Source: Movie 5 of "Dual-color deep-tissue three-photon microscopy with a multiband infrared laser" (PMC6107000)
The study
The authors build a laser emitting pulses at 1.3 and 1.7 µm together, and test it for three-photon imaging of green and red fluorescent proteins in nervous tissue, along with third-harmonic generation (THG), a label-free signal showing tissue structure.

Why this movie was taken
It is a test on live tissue. Chick neural tube was electroporated at embryonic day 2 with Neurog2 (a proneural gene, used to induce neural differentiation), EGFP (green, cytoplasm) and H2B-mRFP (red, chromatin). One day later the electroporated side was peeled off, mounted in agarose and kept in medium on a 37 °C heating plate. Left panel: green and red fluorescence, overlap yellow-orange. Right panel: apparently the same field with THG added in grey. The printed clock runs from 0 to 160 min over 17 frames, about 10 min apart if evenly spaced (the caption says a 2-hour experiment). The scale bar length is not stated for the movie; the related figure uses 100 µm.

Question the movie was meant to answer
Can live, dual-labelled tissue be followed over time with this source, and do the labelled cells change in position or shape?

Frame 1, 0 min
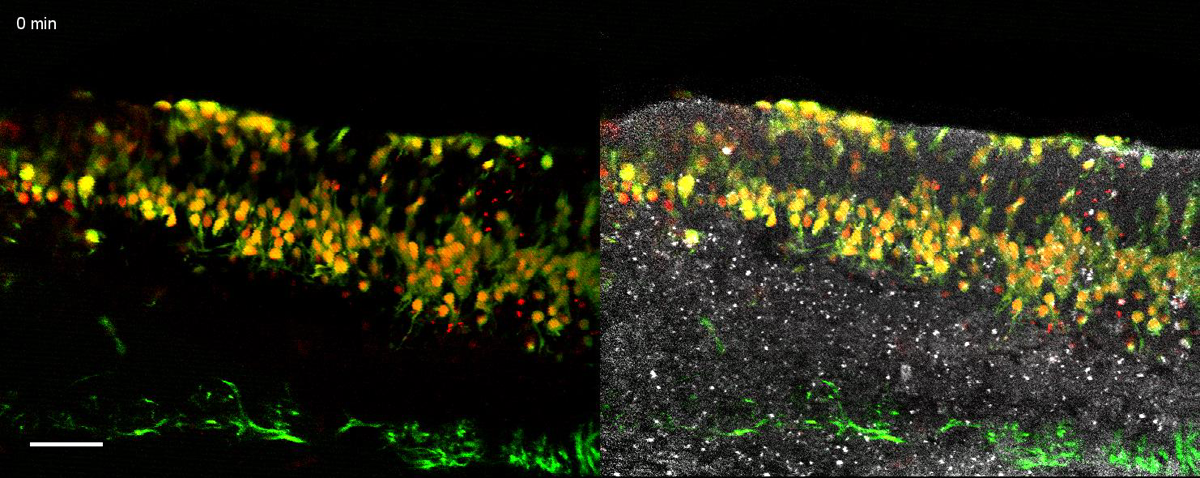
The tissue is a slab of living chick neural tube, one day after the plasmids entered its wall. Normally the wall is a pseudostratified epithelium: progenitors span it from the ventricular (apical) to the basal surface, shuttle their nuclei with the cell cycle and divide apically. Neurog2 is known to push progenitors out of the cycle; the new neurons then detach apically, settle basally and grow axons. EGFP fills the cytoplasm and H2B-mRFP marks chromatin, so cell shape and nuclear position can be followed separately, while THG outlines unlabelled tissue.

Differentiation already looks well advanced. Most labelled cells are packed in a deep band, and several extend thin EGFP-filled processes away from the free surface, as young mantle-zone neurons would. A second group lies at the free edge, probably the ventricular surface, with fewer cells and faint radial strands between the two layers. THG shows that this sparse zone is tissue, not a gap. Farther in, EGFP-filled fibres without chromatin signal are probably axons or other processes whose cell bodies lie elsewhere. Some small, compact H2B-mRFP spots with little EGFP could be dying cells or debris. One frame cannot show movement; the test is whether cell bodies and processes now shift or change shape.

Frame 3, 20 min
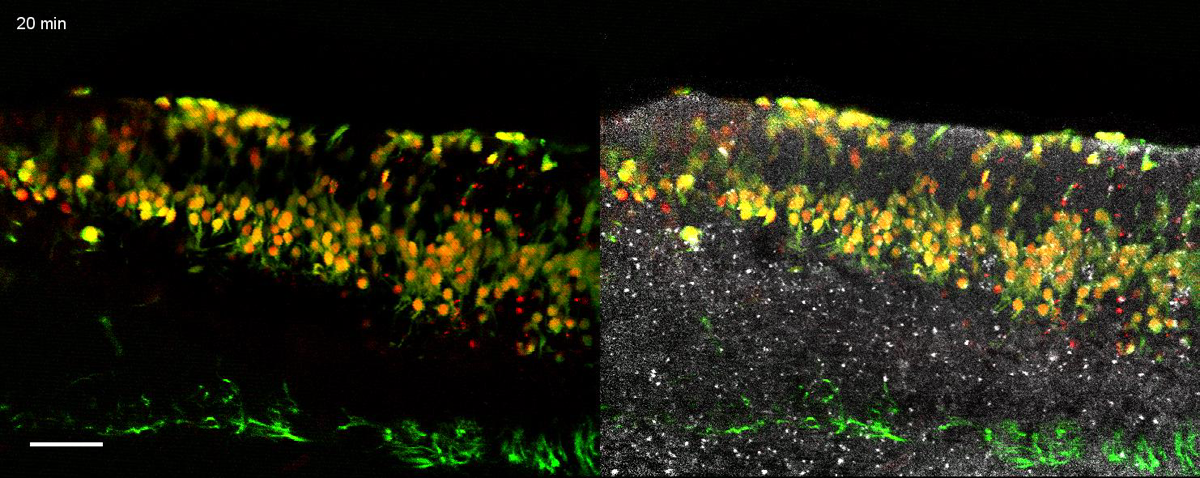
The labelled neurons hold their positions over these 20 minutes. The same cell bodies can be recognised in the deep band, most still with short EGFP-filled processes, and the deep fibres keep their pattern. That suits cells that have mostly finished migrating, though 20 minutes is short: nuclear travel across such an epithelium usually takes hours. A slight displacement shared by the whole slab is tissue drift.

Change is local. One EGFP-rich cell just beneath the free edge goes from rounded to angular within the first 10 minutes, and a neighbouring group at the surface becomes more continuous and flattened, suggesting that these cells are remodelling their shape or contacts. Tilting of the slab through the focal plane could contribute.

The small H2B-mRFP bodies rearrange most, both in the sparse zone and along the basal side of the band, while intact neurons beside them stay put. They are probably chromatin fragments of dying cells being carried or engulfed by neighbours, but at 10-minute sampling I cannot follow each one. I see no clear mitosis.

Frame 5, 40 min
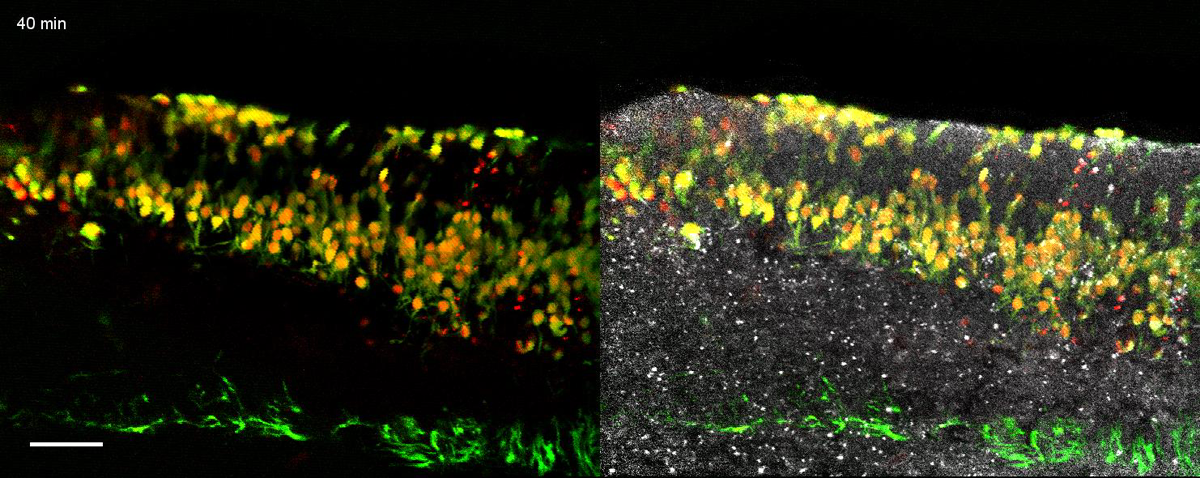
A labelled cell near the free edge may be starting to die while the surrounding neurons hold their positions. It is bright in EGFP and H2B-mRFP until 30 min, when small H2B-mRFP bodies already lie against it. By 40 min a smaller, dimmer double-labelled body remains at its place, and the bodies below it form a clear cluster beside bright THG spots, with almost no EGFP. Early apoptotic fragmentation would look like this, but so would the cell leaving focus as an older cluster of debris enters it. EGFP could be lost from such debris by leakage, or quenched in a neighbour's acidic phagosome, where mRFP lasts better.

The angular cell nearby that I read as remodelling shrinks by 30 min, and only a thin EGFP strand toward the surface is left at 40 min, so it was more likely dying or leaving the focal plane.

At the basal side of the band, a small H2B-mRFP patch becomes a rounded, double-labelled cell body, probably a neuron coming into focus. The deep fibres keep their broad layout, though one upright process becomes prominent at the densely labelled end. The cause of any death, whether dissection, electroporation, light or normal cell death, cannot be told from this.

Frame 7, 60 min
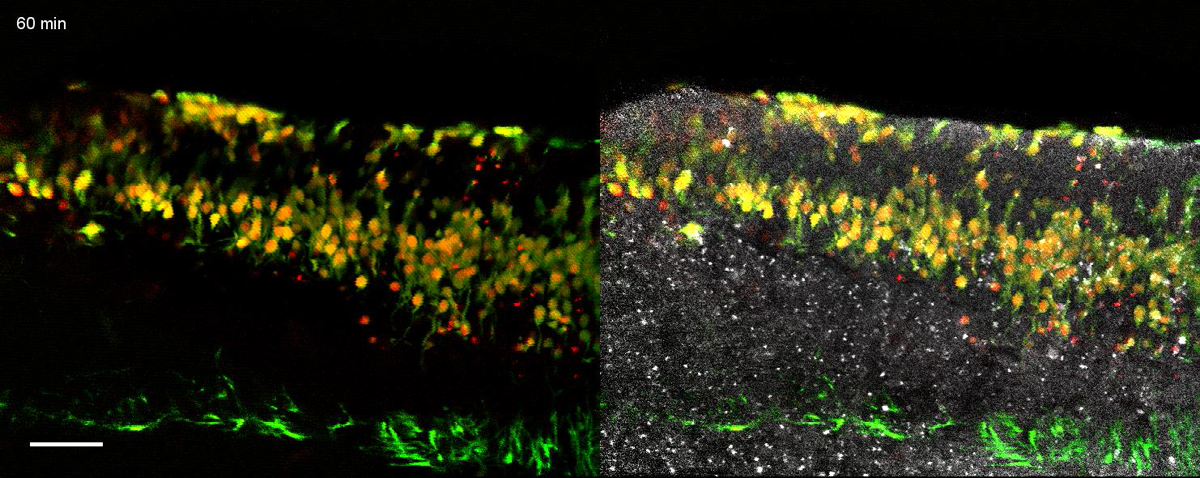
The young neurons of the deep band still hold their places through the first hour, so I see no net migration, but EGFP-filled processes change. At the densely labelled end of the deep fibres, bundles that ran along the slab give way to a fanned, upright group by 60 min. At the basal edge of the band, a process barely visible at 40 min now runs away from the neurons. Growth could do this; processes tilting or rising into the focal plane would look the same.

Single cells also change shape. At the thinly labelled end of the band, one rounded EGFP-rich cell lengthens, and an isolated one on the basal side becomes smaller and more angular, by remodelling or a slight focal shift.

Loss of labelled bodies continues in scattered places. In the sparse zone, the cell that had dimmed near the free edge almost disappears by 50 min while the chromatin fragments beside it spread out and regroup. At the basal edge, a compact H2B-mRFP body with little EGFP appears by 50 min and stays, while a crescent-shaped cell nearer the other end has largely gone by 60 min. Beside one labelled cell in the sparse zone, THG-bright bodies become more prominent, possibly lipid-rich or condensed debris. I still see no clear mitosis.

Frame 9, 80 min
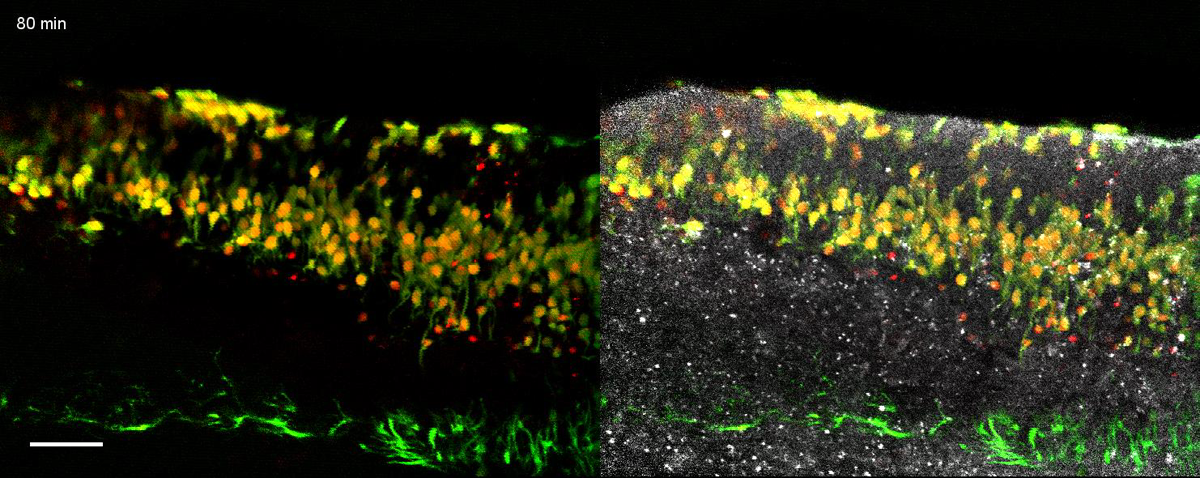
The young neurons keep their arrangement through 80 min, so there is still no collective migration, but single cells go on changing. The isolated cell basal to the band shrinks from a star-like outline to a compact oval by 80 min, continuing its earlier trend. It may be retracting processes or dying, though it keeps both labels and could also be leaving focus.

In the sparse zone, a bright double-labelled cell stands from 70 min at the spot where the cell near the free edge had faded. A return to focus, or a neighbour moving in, explains this better than fragmentation of that cell. At the band's apical edge, two rounded, double-labelled bodies become distinct while an angular neighbour fades. I favour nuclei shifting into and out of the focal plane over mitotic rounding, as I see no condensed chromosomes or paired daughters.

At the basal edge, the process seen at 60 min and the small cell body on it become several times brighter, yet its tip ends at about the same depth, so refocusing fits better than growth. The upright fibres of the deep fan keep their layout.

Compact H2B-mRFP bodies persist in the sparse zone and along the basal edge, where another stands out by 70 min, so debris is not being cleared quickly. The paired THG-bright bodies in the sparse zone become one, by merging or loss of one from the plane.

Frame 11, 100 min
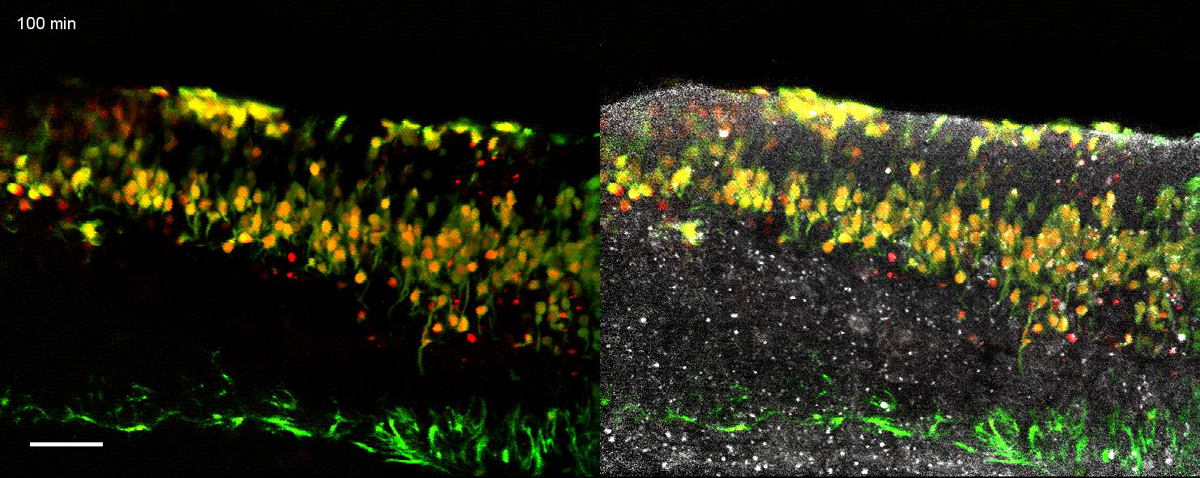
The isolated cell basal to the band probably remains alive: its outline begins to spread again at 90 min and is star-like, with fine EGFP-filled processes, by 100 min. This weakens my suggestion that its shrinkage meant death; cycles of retraction and extension now fit better, though refocusing could still contribute.

The longest basal process ends about one cell-body diameter deeper by 90 min than at 80 min, with its shaft no brighter, then holds at 100 min. This is the best sign of axon extension so far, although an oblique process sliding through the plane could do the same. At the densely labelled end of the deep fibres, upright processes reach farther toward the band. Among them one EGFP-rich body gains H2B-mRFP by 100 min, so a cell body has come into the plane there; part of this change is therefore refocusing.

At the band's apical edge, one rounded, double-labelled cell shrinks over the 20 minutes to a small body with a THG-bright point, while the process beneath it fades. It is probably condensing and dying, or leaving the focal plane. In the sparse zone, the chromatin-fragment cluster loosens into separate bodies, perhaps moved by neighbours that engulfed them. Two H2B-mRFP bodies at the basal edge stay put, so clearance there is slow. Most neurons still hold position.

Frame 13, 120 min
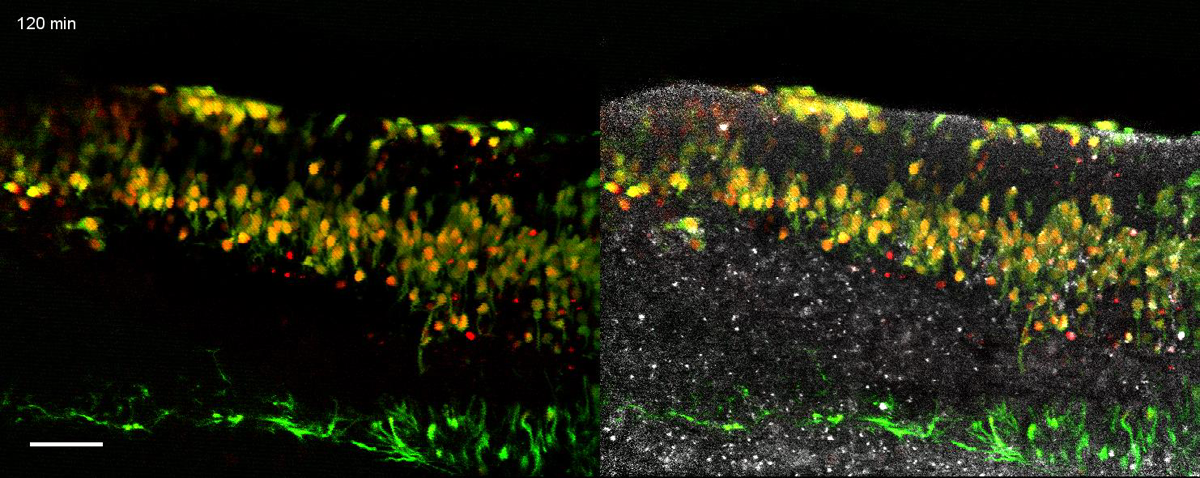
The isolated cell basal to the band changes again, and its outcome is less clear than I suggested. By 110 min its star-like outline flattens and sends out a sideways process, THG-bright material appears around it, and an H2B-mRFP-rich body lies just below; by 120 min the two bodies are clearly separate. A second cell entering focus or fragmentation could explain this pair; division is less likely, as I see no condensed chromosomes, so the evidence for healthy retraction and extension is weaker.

In the band nearby, an elongated neuron rounds up by 110 min and stays compact, perhaps withdrawing a process. A double-labelled body becomes distinct at the basal edge as fine processes beside it fade by 120 min. Both labels and THG dim across the whole wall at 120 min while the deep fibres keep their brightness, so a tilt or focal shift probably contributes.

Elsewhere most neurons hold position. The longest basal process gains no obvious length. At the densely labelled end, more of the deep fibres reach toward the band, although their total EGFP is unchanged. This could be processes extending or the same tilt bringing upright ones into view, so sustained outgrowth remains undemonstrated.

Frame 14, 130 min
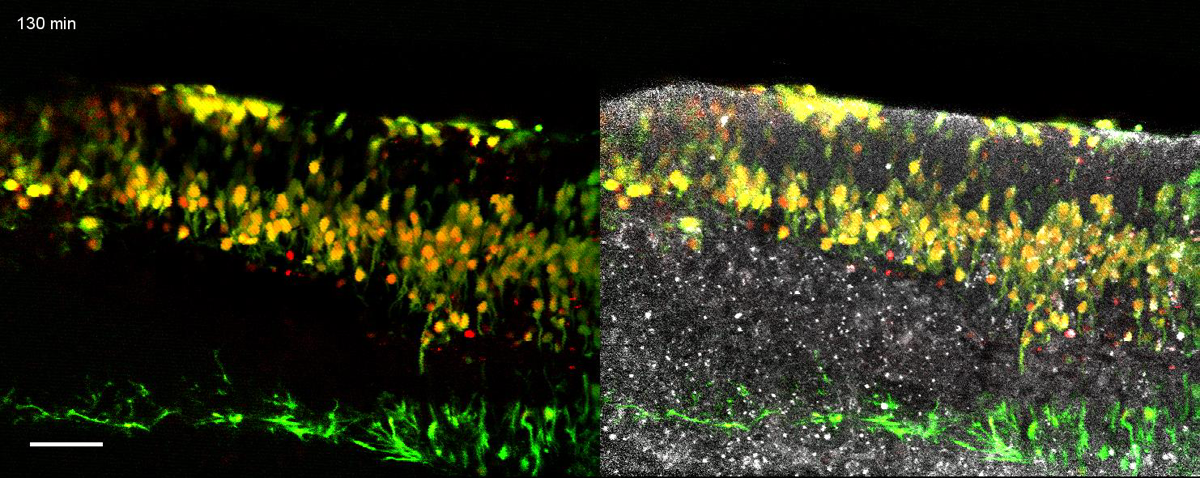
The labelled neurons still hold their arrangement, and most of the change is a brightening of EGFP and H2B-mRFP across cells and deep fibres alike. New protein synthesis would not raise both so evenly in 10 minutes, so better excitation or focus is the likely cause. Fine processes now easier to see are therefore not evidence of growth. The longest basal process is brighter but ends at about the same depth.

Local shape changes stand out against this. The isolated cell basal to the band loses most of its sideways process and becomes a compact oval, despite the brighter signal, which favours retraction or a focal shift over simple dimming. The H2B-mRFP-rich body beside it stays put, so the pair may be two cells; rapid fragmentation looks less likely.

At the free edge, a flattened EGFP-rich cell becomes a rounded bulge. It could be rounding up, perhaps before extrusion or division, but I see no condensed chromosomes to support mitosis.

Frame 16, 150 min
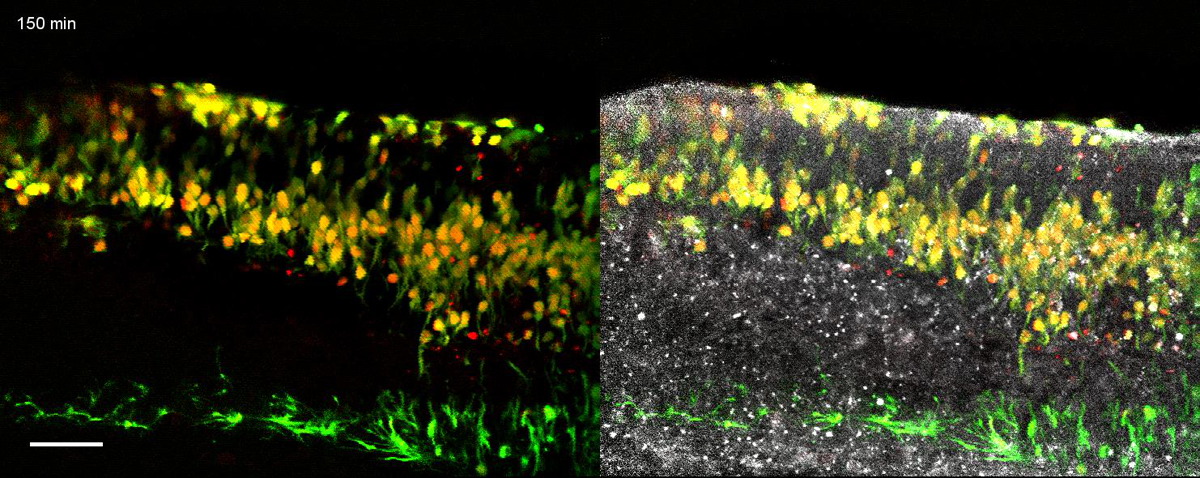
The isolated cell basal to the band loses about a fifth of its EGFP relative to the neighbouring band. Its compact body becomes dim and irregular by 140 min and does not recover at 150 min, when THG-bright material lies around it. Departure from the focal plane explains this most simply, though death with leakage of cytoplasm is possible. The H2B-mRFP-rich body below brightens and now lies farther from it, which supports two separate cells.

In the sparse zone, a double-labelled nucleus at the thinly labelled end becomes rounder and more distinct, either moving or entering focus. Under the free edge at the other end, two bright, rounded, double-labelled cells stand side by side. They came into view separately, so they are not a daughter pair. Small H2B-mRFP bodies near them become clearer, probably chromatin debris. At the basal edge, one such body changes from compact to elongated, so debris is still being reshaped or moved.

The neurons otherwise hold position. Both labels and THG dim at 140 min and recover by 150 min, supporting an optical cause for the earlier brightening. The longest basal process ends less than half a cell diameter deeper and shows fine side branches at its tip by 150 min, possibly an exploring growth cone. Another thin process appears between band and deep fibres. I see no mitosis.

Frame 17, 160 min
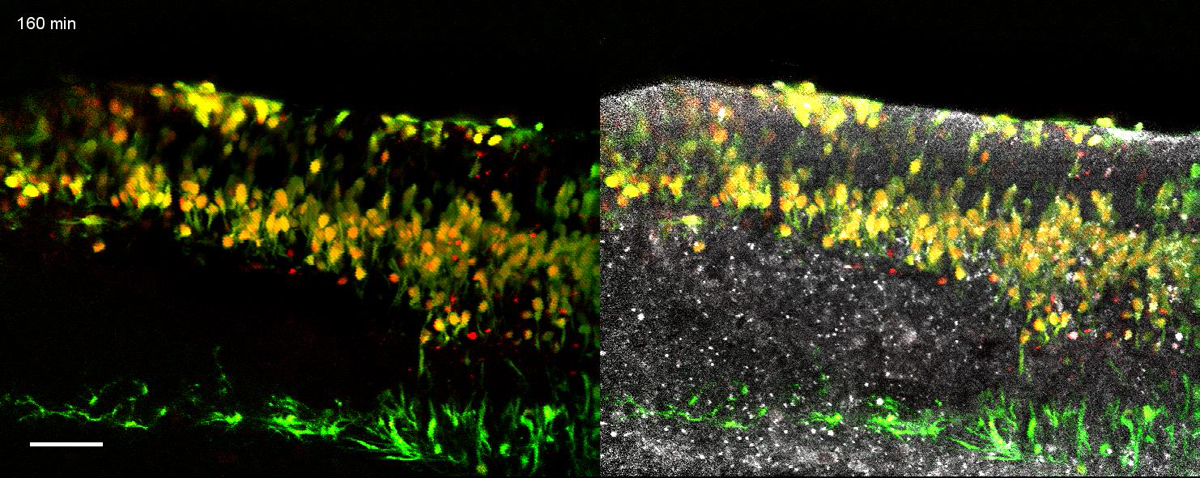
The isolated cell basal to the band probably did not die. Its dim, irregular body draws together into a flattened, spindle-like EGFP-rich cell with thin processes on both sides. It is only slightly brighter than at 150 min, but a leaking cell would not regain a sharp outline and fine processes within 10 minutes. The cell, or its neighbour at that spot, more likely moved through the focal plane while reshaping its processes. The H2B-mRFP-rich body below stays put, again supporting two cells.

In the thinly labelled end of the band, a blurred group resolves into a rounded, chromatin-rich body and an angular EGFP-rich one, while an elongated cell nearer the free edge fades. With no condensed chromosomes, refocusing fits better than division.

The neurons end the movie in their original arrangement, with H2B-mRFP bodies persisting at the basal edge. The longest basal process gains nothing more in these 10 minutes, though it ends about one and a half cell diameters deeper than at 80 min. The deep fibres at the densely labelled end finish as upright strands unlike the bundles of the start. Individual cells changed shape or left view, and these processes may have grown, but collective migration and sustained axon growth were not shown.

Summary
The neural tube wall makes neurons by sending progenitors' daughters from its ventricular surface to a basal mantle layer. Neurog2 is known to drive cell-cycle exit and neuronal commitment (PMC5945229); without a matched control, this movie cannot show its effect. At 0 min most labelled cells, probably young neurons, already form a deep band, with a smaller group at the free, probably ventricular edge. The band kept its arrangement through 160 min, apart from a steady drift of about one and a half cell diameters shared by the slab. Single cells changed more. One near the free edge faded between 30 and 50 min beside H2B-mRFP fragments, but a double-labelled cell stood at the same spot from 70 min, so its death is uncertain. The isolated basal cell repeatedly altered its outline, partly through focus. A basal process appeared by 50 min and ended about one and a half cell diameters deeper at 160 than at 80 min. Deep EGFP fibres changed most: from 60 min those at the densely labelled end turned from lengthwise bundles into upright strands.

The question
The movie answers the imaging part clearly: EGFP, H2B-mRFP and THG remain usable from 0 to 160 min without lasting loss of signal, and much of the neuronal band can be matched across these frames. It answers the behavioural part only partly. Individual cells change shape, as the isolated basal cell does between 40, 100 and 160 min, and surface cells differ between 0 and 100 min. Collective migration is not seen. Axon growth, small cell movements and division remain unproven, because a single plane sampled every 10 minutes cannot separate them from drift or refocusing. Survival of most cells argues against gross damage, and EGFP-poor H2B-mRFP bodies do not accumulate, but the debris present means the preparation was not shown to be harmless.

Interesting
First, free-edge cells change from mostly separate, rounded bodies at 0 min to flatter, more continuous patches by 40 to 100 min, with rounded cells again distinct beneath the edge by 150 min. They may be spreading or losing apical polarity after dissection. I am moderately sure of the change, but not the cause. Z-stacks with ZO-1 and N-cadherin staining, compared with slabs fixed immediately, would test this.

Second, H2B-mRFP bodies with little EGFP lie at the basal edge from the start, and one that appears at 50 min persists to 160 min, while fragments in the sparse zone rearrange. Neighbours may engulf and slowly digest dead cells. I am fairly confident of debris, less of engulfment. Cleaved caspase-3 and lysosomal markers would test it; unimaged and Neurog2-free controls would address the cause of death.

Third, some processes may be growing. If the bar is 100 µm, the longest basal process advanced about 15 µm per hour after 80 min, within the 5 to 75 µm per hour of commissural growth cones crossing the floor plate (PMC8248161), and its tip looked branched by 150 min. EGFP from the deep fibres at the densely labelled end roughly doubled while the band rose by about a quarter. A cell body entering the plane among them at 100 min shows that refocusing contributes, so confidence in growth is low to moderate. Membrane-GFP volumes every 1 to 2 minutes, traced to cell bodies, would decide.

